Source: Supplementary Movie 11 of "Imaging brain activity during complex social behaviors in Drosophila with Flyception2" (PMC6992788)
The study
The authors track freely walking adult Drosophila with steered mirrors and image labelled neurons through a window in the head, at different stages of mating.

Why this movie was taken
It films a male together with the female he has already mated with. His P1 neurons (a fruitless-expressing, male-specific cluster) carry GCaMP6s (brighter when calcium rises) and tdTomato (calcium-independent reference), driven by P1a-Gal4. Panels, left to right: arena view (blue dot male, red dot female); fly view, with three reflective beads on the head coverslip as bright spots; tdTomato; GCaMP6s; tdTomato with the GCaMP6s/tdTomato ratio in rainbow pseudocolour over the masked P1 regions of both hemispheres. Head images are computationally rotated and centred so the male faces down. In companion movies a slashed-o marks frames excluded for poor quality. Arena 44 × 40 mm; original fluorescence acquisition 50 Hz; the movie's frame interval is not stated and no clock or scale bar is visible in the frames supplied.

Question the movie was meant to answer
How do the two flies behave, and does the P1 calcium signal in the male change with what he does?

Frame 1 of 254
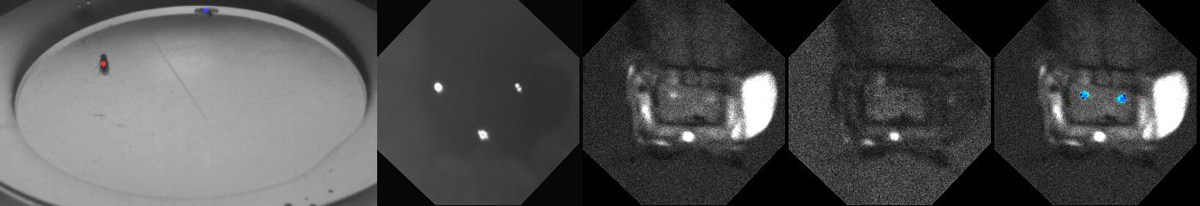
The male's P1 neurons sit between his senses and his courtship behaviour. In other work, these fruitless-expressing cells in each brain hemisphere pool cues about a potential mate, notably pheromones tasted when a foreleg taps her, along with smell and vision. Their activity promotes chasing and wing song, and can sustain a courtship state. Mating changes both partners: copulation lowers a male's courtship drive, while a mated female carries male-derived pheromone and tends to reject suitors. The experiment asks whether P1 still responds to this female, and whether its calcium follows what the male does. Because tdTomato ignores calcium, dividing GCaMP6s by it largely cancels shared changes caused by head motion or focus.

At the start the pair are apart: the male is at the arena's far edge and the female on the open floor, well beyond tapping range, so he is not courting her at close quarters. The P1 regions in both hemispheres have similar ratios, apparently near the low end of the scale, and GCaMP6s is dim there, consistent with little P1 activity. One frame cannot establish his baseline. The intense tdTomato-channel patch beside the brain lies outside the P1 mask and has no GCaMP6s counterpart; it is probably eye or cuticle fluorescence, not neural activity.

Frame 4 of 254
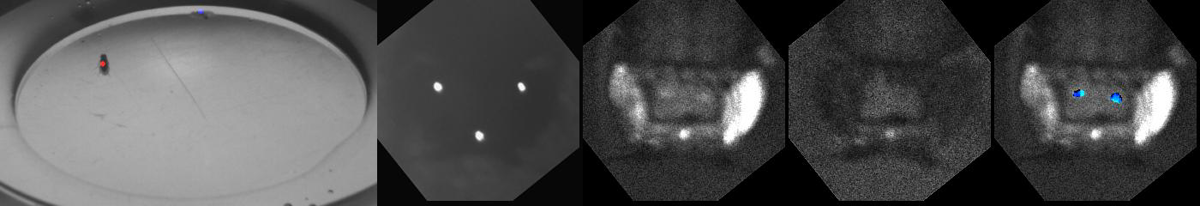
The male is walking along the arena's far edge while his P1 neurons stay quiet. He advances a short way, in small successive steps, slightly narrowing the still wide gap to the female, who stays put. A few steps along the rim cannot tell us whether he has noticed her; they fit ordinary wall-following as well as an approach.

In his P1 regions the GCaMP6s/tdTomato ratio remains low in both hemispheres, with patchy variation but no sustained rise, so walking alone brings no obvious P1 calcium increase here. That is what one would expect if P1 needs mate cues, particularly taste by touch, which he cannot get at this distance.

His head seems to roll or tilt as he moves: the bright flank on one side narrows while its partner on the other broadens. This pairing strengthens the reading that they are the compound eyes. By the end both channels blur, so small ratio differences within P1 should not be read as calcium changes.

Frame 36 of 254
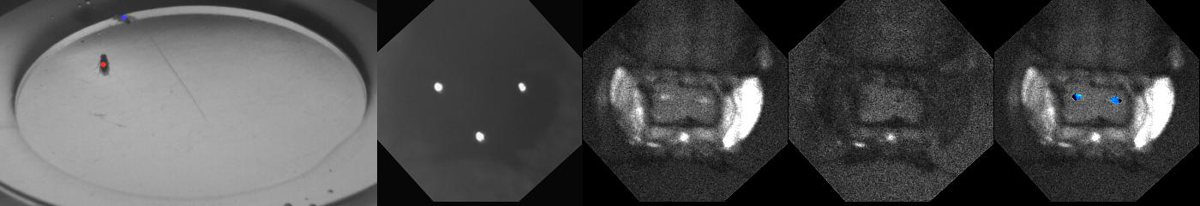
The male keeps following the rim and so comes closer to the female, but his P1 neurons give no lasting calcium response. He walks steadily toward her side of the arena and slows near the end. She stays in place, neither fleeing nor approaching. He remains on the edge, still several body lengths away, without turning in to chase or tap her, so wall-following explains the narrowing gap as well as pursuit does.

The GCaMP6s/tdTomato ratio flickers in each hemisphere but always falls back to about 0.15 of the display scale. P1 activation by a mate cue would probably raise both sides and outlast such a flicker; the mask also changes size as the head moves, so noise is the simpler reading. Three brief moments late in the walk are excluded for poor quality.

If he can see or smell her from here, that is not driving P1 detectably. Missing touch, reduced drive after mating, or both could explain this.

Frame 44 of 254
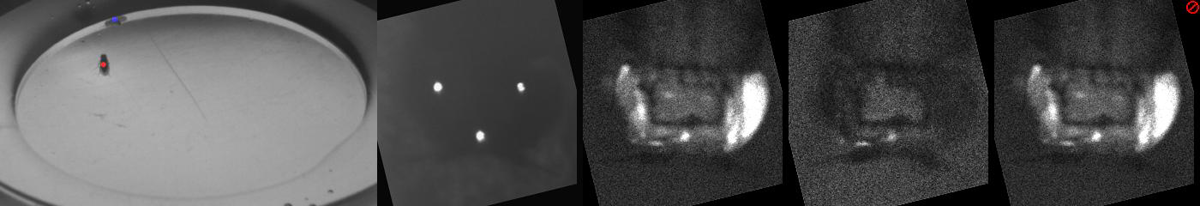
The male nearly stops walking and begins to turn, still without evident P1 activation. He creeps only a short way along the rim toward the female's side, and she holds her place, so neither fly closes the gap. Because the head images are rotated to keep him facing one way, the swing of their borders reports his own turning: slight at first, then faster at the end. Whether he is orienting toward her or just following the curved wall cannot be told from this, and I see no chase or tap.

While the P1 regions can be measured, their ratio stays low on both sides. One hemisphere dips briefly and recovers, too fast and one-sided to suggest a real calcium change. As he turns, his head probably rolls too, since one eye narrows, and the P1 signal blurs. The last moments are excluded, so any P1 response to this turn is unknown rather than absent.

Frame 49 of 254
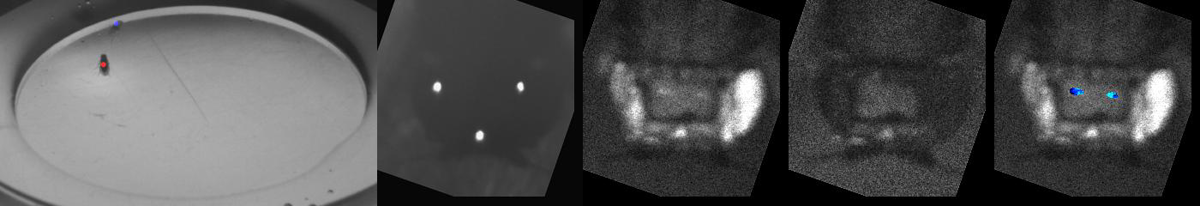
The male pivots almost on the spot, and when his P1 neurons can be read again they show no lasting response to the turn. The head-image borders swing steadily in one direction through roughly 30 degrees and slow at the end, while he barely shifts along the rim. His body looks shorter in the arena view, so he has probably swung out of line with the wall. That weakens plain wall-following as the reason for this turn, but whether he now faces the female is unclear. She stays put, and he neither approaches nor taps her.

Measurements are excluded until the last moment, when both hemispheres return with low ratios. One is slightly higher, within the earlier flicker. GCaMP6s fades slowly, so a strong response would probably have left a trace; a small or brief one could have been missed. The narrowed eye broadens again, suggesting his head is levelling out, which may be why P1 became measurable.

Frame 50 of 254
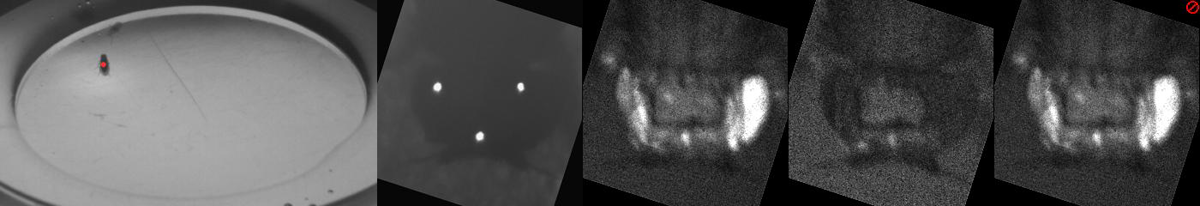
The male's P1 activity becomes unreadable again almost as soon as it returned: this moment is excluded, so it neither supports nor rules out a response to the end of his turn. The broad GCaMP6s glow over the central brain does not brighten obviously, but without the P1 mask and ratio that cannot stand in for P1 calcium.

His head has probably pitched or rolled slightly. The tdTomato-channel band between the brain and one eye separates more clearly from the eye, and the small midline patch at the front of the head becomes narrower and longer. A quick head movement could produce both changes, partly as smear, and neither needs a neural explanation.

His body stays at the rim and his heading changes little, so the pivot has nearly stopped. The female remains in place, still out of tapping range, with no chase or contact visible.

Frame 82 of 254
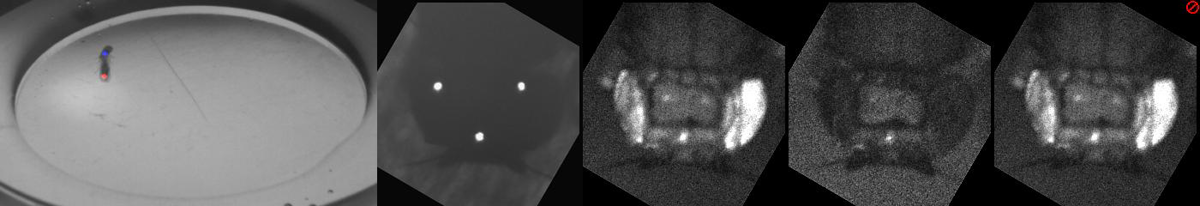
The male now leaves the rim and meets the female head to head, yet his P1 neurons stay at baseline through most of the encounter. He covers most of the gap early, then pauses with his head at hers (her translucent wings point away from him). Their outlines touch at times, and near the end he creeps a little closer while his heading swings by about 5 to 10 degrees. This makes it more likely that his earlier pivot was orientation toward her. She backs off slightly partway through, and at the end her outline stretches and smears, as if she is starting a fast movement. His legs are too small to resolve, so tapping is now possible but not demonstrated.

During the pause, the ratio holds near 0.15 of the display scale on both sides, as it did along the rim, although P1 is in sharper focus than before. Being near her, and perhaps brief contact, has therefore not yet raised his calcium. In the last few readable moments one hemisphere climbs to nearly twice that level while its partner barely changes: either noise or the first sign of a response, since GCaMP6s lags neural activity. The final moment is excluded.

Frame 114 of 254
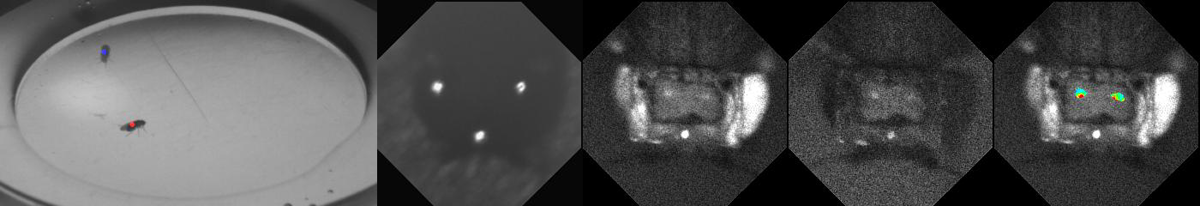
The female leaps away from the male, and his P1 neurons now give a clear, sustained calcium response in both hemispheres. She leaves fast enough to smear, appearing first beside him with a wing raised, and lands several body lengths off in the open arena within about three frames. He stays where she left him, turning only about 15 degrees on the spot. Her escape fits a mated female's reduced receptivity, though simple avoidance would look the same.

His P1 ratio starts climbing as she goes and keeps rising for about 20 frames, from about 0.15 of the display scale to about 0.4 on one side and 0.6 on the other. Two spots of GCaMP6s emerge at the P1 regions: against the surrounding brain they brighten about three- to fourfold, while tdTomato gains only about a quarter. Focus alone cannot explain this, because equally sharp views just before she left gave low ratios. The highest values along the front edge of each mask do probably reflect a small offset between channels, and a broad brightening shared by both channels adds to the glow.

Contact just before she left is the likeliest trigger: in other work, leg neurons that sense female pheromones excite P1 [PMC4695383]. The touch, her sudden movement and her escape cannot be separated here. Yet he neither chases nor visibly sings, so P1 is active without overt courtship, perhaps because mating has lowered his drive [PMC9439213].

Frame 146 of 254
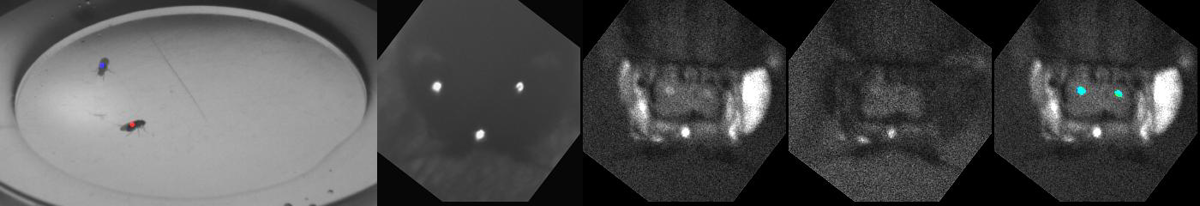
The male's P1 calcium stays raised while he stands where the female left him, then partly declines as he starts walking. He makes only small turns at first. Late on he moves about a body length further into the arena, which narrows the gap because she never moves from her landing place. His path passes to one side of her rather than straight at her, so this could be renewed approach or ordinary walking, and she remains out of tapping range.

The ratio drifts down gradually on both sides, but at the end it is still about twice its level before the encounter, with one hemisphere higher than the other. The two GCaMP6s spots remain visible over P1 through most of the interval and then fade. Because she is now far away, no fresh touch maintains the signal. Lingering P1 activity could, and so could the slow decay of GCaMP6s itself; without a frame interval the two cannot be told apart.

As he begins to walk, both channels brighten briefly across the whole brain, which is light or focus rather than calcium. His walking brings no new P1 rise, so whatever P1 is signalling, it is fading rather than building toward a chase.

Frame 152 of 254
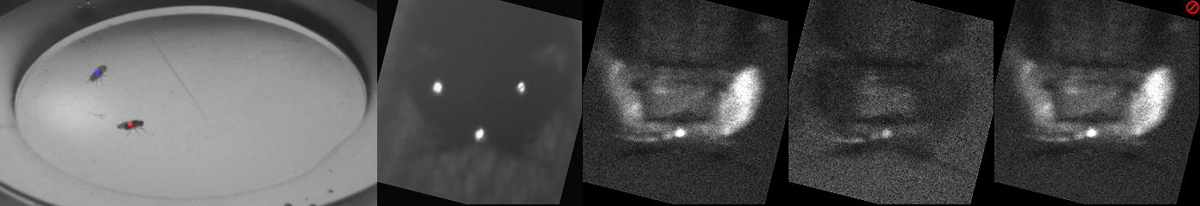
The male walks slowly, then swings sharply, with his P1 calcium still above its level before the encounter until the turn makes his brain unreadable. He creeps forward first, and then the head-image borders rotate about 25 degrees, mostly at the end. His body axis now points past the female on the far side from where she stands, and the gap hardly changes. She stays on the same spot but begins to turn there. This weakens the idea of a renewed approach: he is probably just exploring, or avoiding her, and nothing resembles a chase.

Before the turn, his P1 ratio flickers around roughly twice its earlier baseline, higher in one hemisphere than the other. It does not climb, so this looks like the tail of his response to the encounter rather than a new one. The last moments are excluded, as his head movement smears the eye and the tissue beside it together, so P1 activity during the turn itself is unknown.

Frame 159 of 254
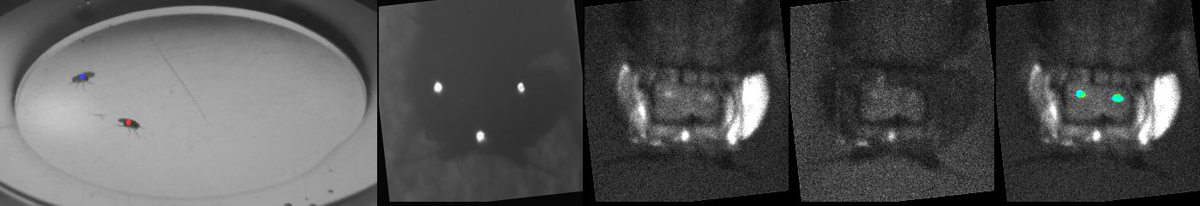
The male completes his turn and walks off from the female, and P1, once readable, is still modestly raised in both hemispheres. The head-image borders swing another 20 degrees or so, mostly at the very start. He then advances about a body length on this new heading. This argues against renewed approach and fits exploration or disengagement, with no chase or contact.

The female does not flee. She pivots gradually on the spot as he moves past, and her darker head end swings further away from him, leaving her wings and abdomen toward his side. She is therefore not turning to face him; she may be preparing to move off, or keeping her front away from a suitor.

As his turn slows, the eye separates sharply from the tissue beside it and P1 becomes measurable, which supports head movement as the reason for the exclusion. Both hemispheres return at about a third of the display scale, roughly twice their level before he met her and no higher than just before the turn. So the turn adds no visible response, and the earlier one is still decaying.

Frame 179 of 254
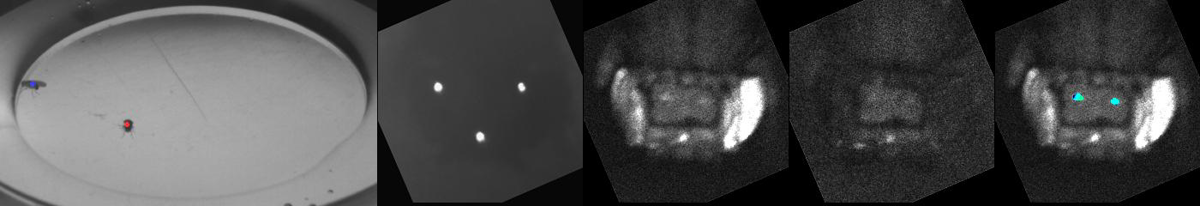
The male keeps walking away from the female until he reaches the arena rim, while his P1 calcium continues to settle without quite returning to its starting level. He covers about two body lengths at a fairly even pace while his heading curves gently, by roughly 15 degrees. This steady departure supports disengagement or exploration over courtship, but does not tell us whether he is avoiding her or simply returning to the wall.

The female finishes her pivot about halfway through, ending nearly end-on to the arena camera, then holds still. Her head points across his path rather than at him, and she does not follow.

P1 is readable throughout, making this a useful sample of his walking state. Both hemispheres hold a little above a quarter of the display scale, against about 0.15 before the encounter, and the GCaMP6s contrast over P1 also remains somewhat above its earlier level. Walking itself probably does not cause this, since he walked along the rim earlier at the lower level; a slow tail of the response is likelier. One eye broadens as the other narrows, probably from a slight head roll.

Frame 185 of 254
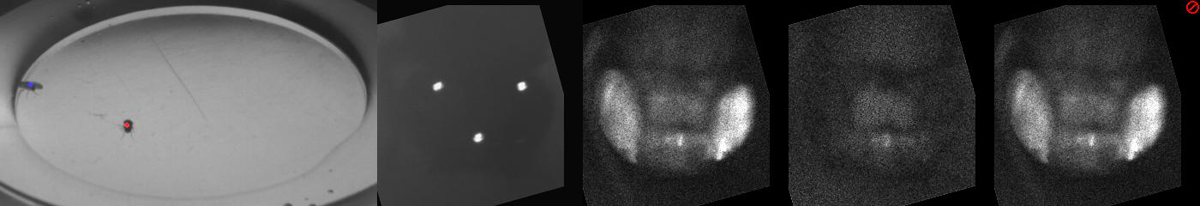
The male reaches the rim and nearly stops, without any convincing new P1 activation. He edges forward only slightly, then begins a small turn at the end, seen as a swing of perhaps 5 to 10 degrees in the head-image borders. The female stays put, well beyond tapping range, so the wall is probably setting his behaviour now.

His head rolls back toward level: the narrowed eye broadens, its partner slims and the midline patch straightens. Faint patches appear outside the head, first near one eye and then the other. These may be stepping legs, perhaps testing the wall; switching sides makes a sustained wing extension for song less likely.

One hemisphere's P1 ratio moves higher for a few readings while the other stays near its level during the walk. GCaMP6s does not brighten; instead P1 fades into its surroundings in both channels as the image blurs, so motion explains the shift better than calcium. One moment partway and the final turn are excluded, leaving P1 activity then unknown.

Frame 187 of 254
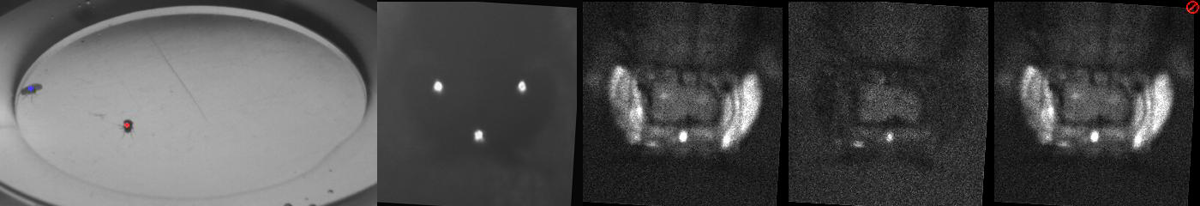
The male continues the small turn he began at the rim, bringing his body closer to line with the wall, but his P1 neurons remain unmeasured. The head-image borders swing about 12 degrees and then about 8, so the turn is slowing. He hardly moves along the rim and the female stays where she was, which fits repositioning at the wall better than a response to her. No approach or contact is seen.

His head becomes steadier as the turn slows: the midline patch smears obliquely and then becomes compact, while one eye resolves into parallel bands, perhaps retina and the tissue layers beneath it. The central GCaMP6s glow also gains sharper edges, with tdTomato structures sharpening alongside it, so focus and reduced motion explain this better than calcium. A new bright speck at the front of the head appears in both channels, outside the P1 regions, and is probably cuticle. Every moment is excluded, so P1 activity during this turn is unknown.

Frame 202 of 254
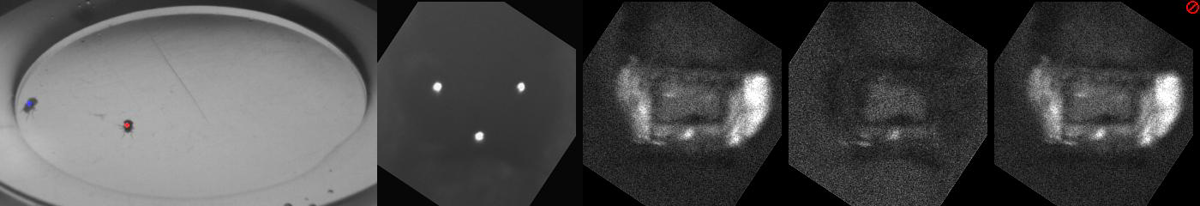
The male walks along the rim while still turning, and his P1 neurons show no new response while measurable. He covers nearly a body length, slightly narrowing the wide gap as the wall carries him level with the female, who stays put. The head-image borders swing roughly 10 to 15 degrees early, hold nearly steady as he walks, then swing about another 15 to 20 degrees at the end. My earlier sense that the turn was slowing was only part of it: he turns in bouts. His path hugs the wall, favouring wall-following over approach, though the last swing could be the start of something new.

P1 is readable through the steady walk. Both ratios sit between a fifth and a third of the display scale, still slightly above their level before the encounter, and lower than when he walked off from her. One hemisphere rises for a single reading without its partner, which is noise rather than calcium. One eye broadens while the other thins and dims, probably a head roll. Faint patches now flank both sides of the head, which fits stepping legs better than one-winged song. The final turn is excluded, so P1 activity then is unknown.

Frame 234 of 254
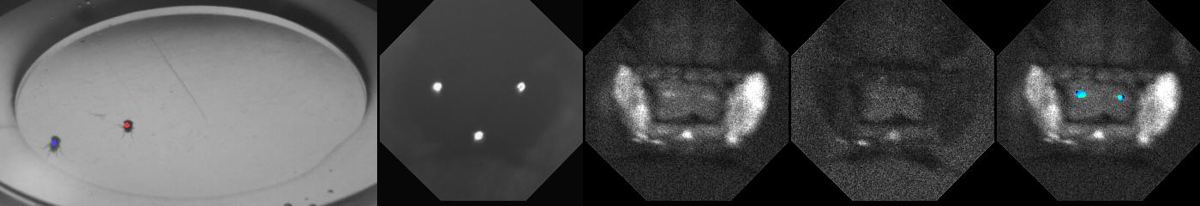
The male swings partly inward off the rim, then veers back and walks past the female without courting her, and P1 shows no new lasting response. The turn that began last time continues for nearly 40 degrees and soon slows. His heading then drifts back roughly 25 degrees as he advances about three body lengths. The gap narrows but stays well beyond tapping range, and she holds her place. That swing therefore did not start a chase; it fits loose wall-following or exploration, perhaps with a brief orientation toward her.

P1 is excluded during most of the inward swing, so a small response then is unknown. When measurement returns, one hemisphere carries readings of higher ratio that its partner lacks, then both hold near a fifth to a quarter of the display scale. That is close to, but still a little above, their level before the encounter. GCaMP6s does not brighten, so the uneven readings are probably noise. Passing her at a distance does not revive the large response that followed their close meeting. Faint patches beside the head appear on both sides, one moving rearward past an eye, as a stepping leg would.

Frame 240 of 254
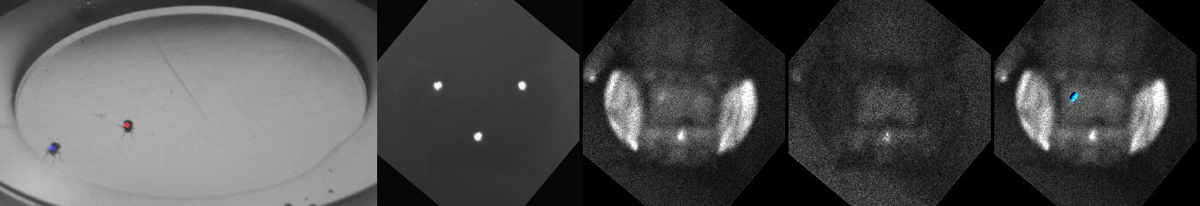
The male walks slowly along the rim and nearly stops at the end, with no sign of courtship or P1 activation. He advances only a fraction of a body length, his heading turns gradually by perhaps 5 to 10 degrees, and the gap to the stationary female widens slightly. He is probably still exploring along the wall.

P1 measurement is intermittent: two moments are excluded and one hemisphere often drops out of the mask. Where readable, the ratio stays low, and by the end the remaining hemisphere reads slightly lower, within the usual flicker. P1 also loses definition in tdTomato, so focus explains the poor signal better than falling calcium. Hemispheric symmetry cannot be judged at the end.

One eye broadens while the streaks beside the midline patch disappear, so his head probably rolls and pitches. A faint band and then a compact bright spot appear beside that eye, after patches behind the opposite eye, fitting moving legs better than sustained one-winged song.

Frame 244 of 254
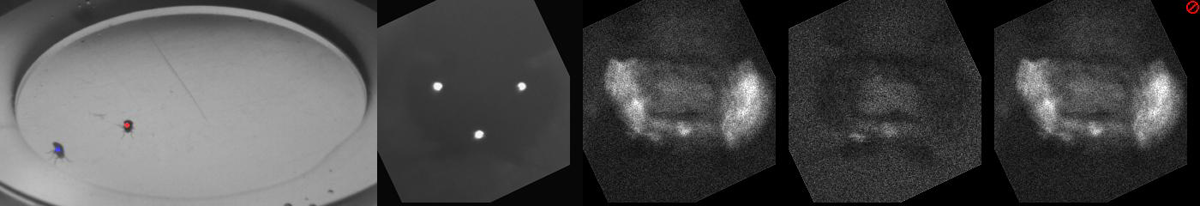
The male pauses at the rim and then turns sharply, with no convincing P1 activation before his brain becomes unreadable. For the first few moments he only creeps. His turn then accelerates: the head-image borders swing a few degrees and then roughly 20 more in the last step, and his body goes from nearly end-on to oblique while he barely shifts. The female stays put and the gap hardly changes, so this looks like another pause-and-turn bout of exploration. Whether he is orienting toward her is unclear, and no chase or tap is visible.

During the pause, the second hemisphere returns to the P1 mask with slightly higher ratios than its partner, which itself rises only a little. GCaMP6s does not clearly brighten, and two small masks amount to little evidence, so noise remains likelier than calcium. As he turns, the eyes lose their crisp rims and smear along with the front of the head, as fast head rotation would produce. The turn itself is excluded, so any P1 response to it is unknown.

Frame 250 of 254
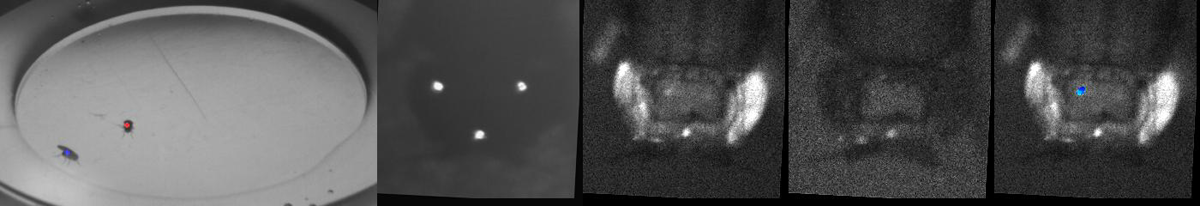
The male finishes his turn by lining up with the wall rather than facing the female, and P1 shows no lasting response once it is readable. The head-image borders swing about 25 degrees, fast at first and then almost stopping, while he shifts only slightly along the rim. His long axis ends roughly parallel to the wall, with the stationary female off to his side, so exploration now fits this turn better than orientation toward her.

As rotation slows, the eyes and brain edges sharpen and P1 returns to the mask, first in one hemisphere and then in both. Both ratios read slightly higher for one moment, but the next reading is low in one hemisphere and the other drops out. GCaMP6s does not brighten, so noise remains likelier than calcium. A strong response during the turn would probably have left a trace.

A faint rod emerges beside one eye and moves rearward, probably a stepping leg, though a wing cannot be excluded.

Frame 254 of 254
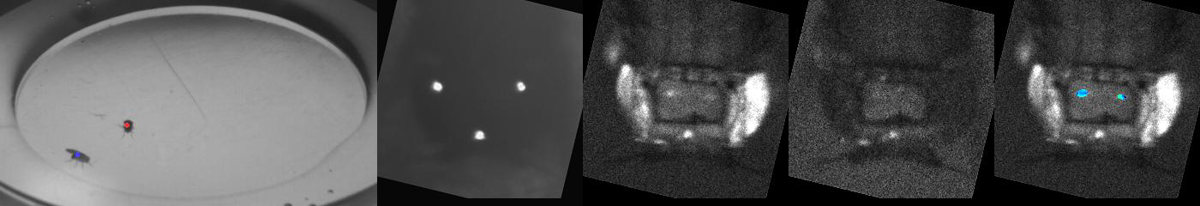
The male resumes walking along the rim, and his P1 neurons end the movie with no new response. He covers roughly half a body length at an even pace, slightly narrowing the gap to the stationary female. The head-image borders swing another 12 degrees or so, mostly early, then hold nearly steady. With no chase or contact, this fits wall-following better than courtship.

P1 is excluded while the midline patch and eyes smear. Both hemispheres return at the last moment at about a fifth to a quarter of the display scale, close to their level before the encounter. It is one sample from small masks, and GCaMP6s does not clearly brighten.

The rod beside one eye disappears, then reappears at the eye's rear edge and moves behind it, a repetition that strengthens the stepping-leg reading.

Across the movie, the male meets this mated female once. His P1 calcium rises strongly on both sides as she leaps away, then decays over many frames while he explores. He does not chase her, so mating has not abolished P1 responses, but here they do not lead to visible pursuit. Reduced drive, her mated state or her rapid escape could each explain that; these frames cannot separate them.

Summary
P1 neurons pool mate cues and, in other work, promote chasing and song and can leave a state lasting minutes [PMC4749567]. In this movie the male explores and engages his former mate once (times are frame numbers, since the frame interval is unknown). He walks along the rim toward the stationary female (1–36), pivots (44–50), then leaves the wall and pauses head to head with her, at times touching (about 61–82). She leaps into the open (83–85) and he lets her go. He later walks near her, turns away (146–159), returns to the rim (by 179) and moves along or near it in bouts of walking, pausing and turning (185–254).

His P1 ratio is low, about 0.15 of the display scale, until the end of the encounter. It then climbs in both hemispheres from about 83, peaks near 0.4 and 0.6 around 103–115, and decays slowly to about 0.3 by 160–179 and about 0.2 at the end. P1 is often unmeasured while he turns.

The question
The movie answers it largely. There is one close encounter, then separation and exploration, with no chase, clear song or copulation visible. P1 calcium changes once, strongly, at the end of that encounter. GCaMP6s over P1 gains three- to fourfold in contrast while tdTomato gains about a quarter, equally sharp views before it (62–78) show low ratios, and neither the courting male with calcium-insensitive GFP nor the solitary GCaMP6s male in the companion movies shows a comparable rise. P1 does not rise with walking, distant sight of her or later measurable turns.

The trigger is not isolated: contact, her sudden leap and her departure coincide, and tapping cannot be resolved. Excluded turns (50, 202 and others) could hide brief responses, and this movie has no pre-mating baseline for the same male.

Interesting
1. P1 calcium keeps rising after the female has gone and outlasts the encounter by many frames (83–179). Brief contact may start activity that the circuit sustains; slow GCaMP6s decay could also stretch it. I am confident of the rise, unsure of the cause of its tail. Test: tap males with a female abdomen for a fixed time, and use a faster indicator with known frame times.

2. P1 is active while the male stands still and does not pursue (83–140). Mating may raise the threshold for turning P1 activity into courtship, in line with lower drive after copulation [PMC9439213], or she may have left too quickly. I am confident of the dissociation in this one male, not of its cause. Test: compare virgin and just-mated males at matched P1 calcium, with a female that cannot escape.

3. The female leaps once, then stays in place and turns her head end away from him as he passes (83–170). She may be avoiding a suitor or simply repositioning. I am confident of the movements, unsure of the motive. Test: compare mated and virgin females, in light and darkness.

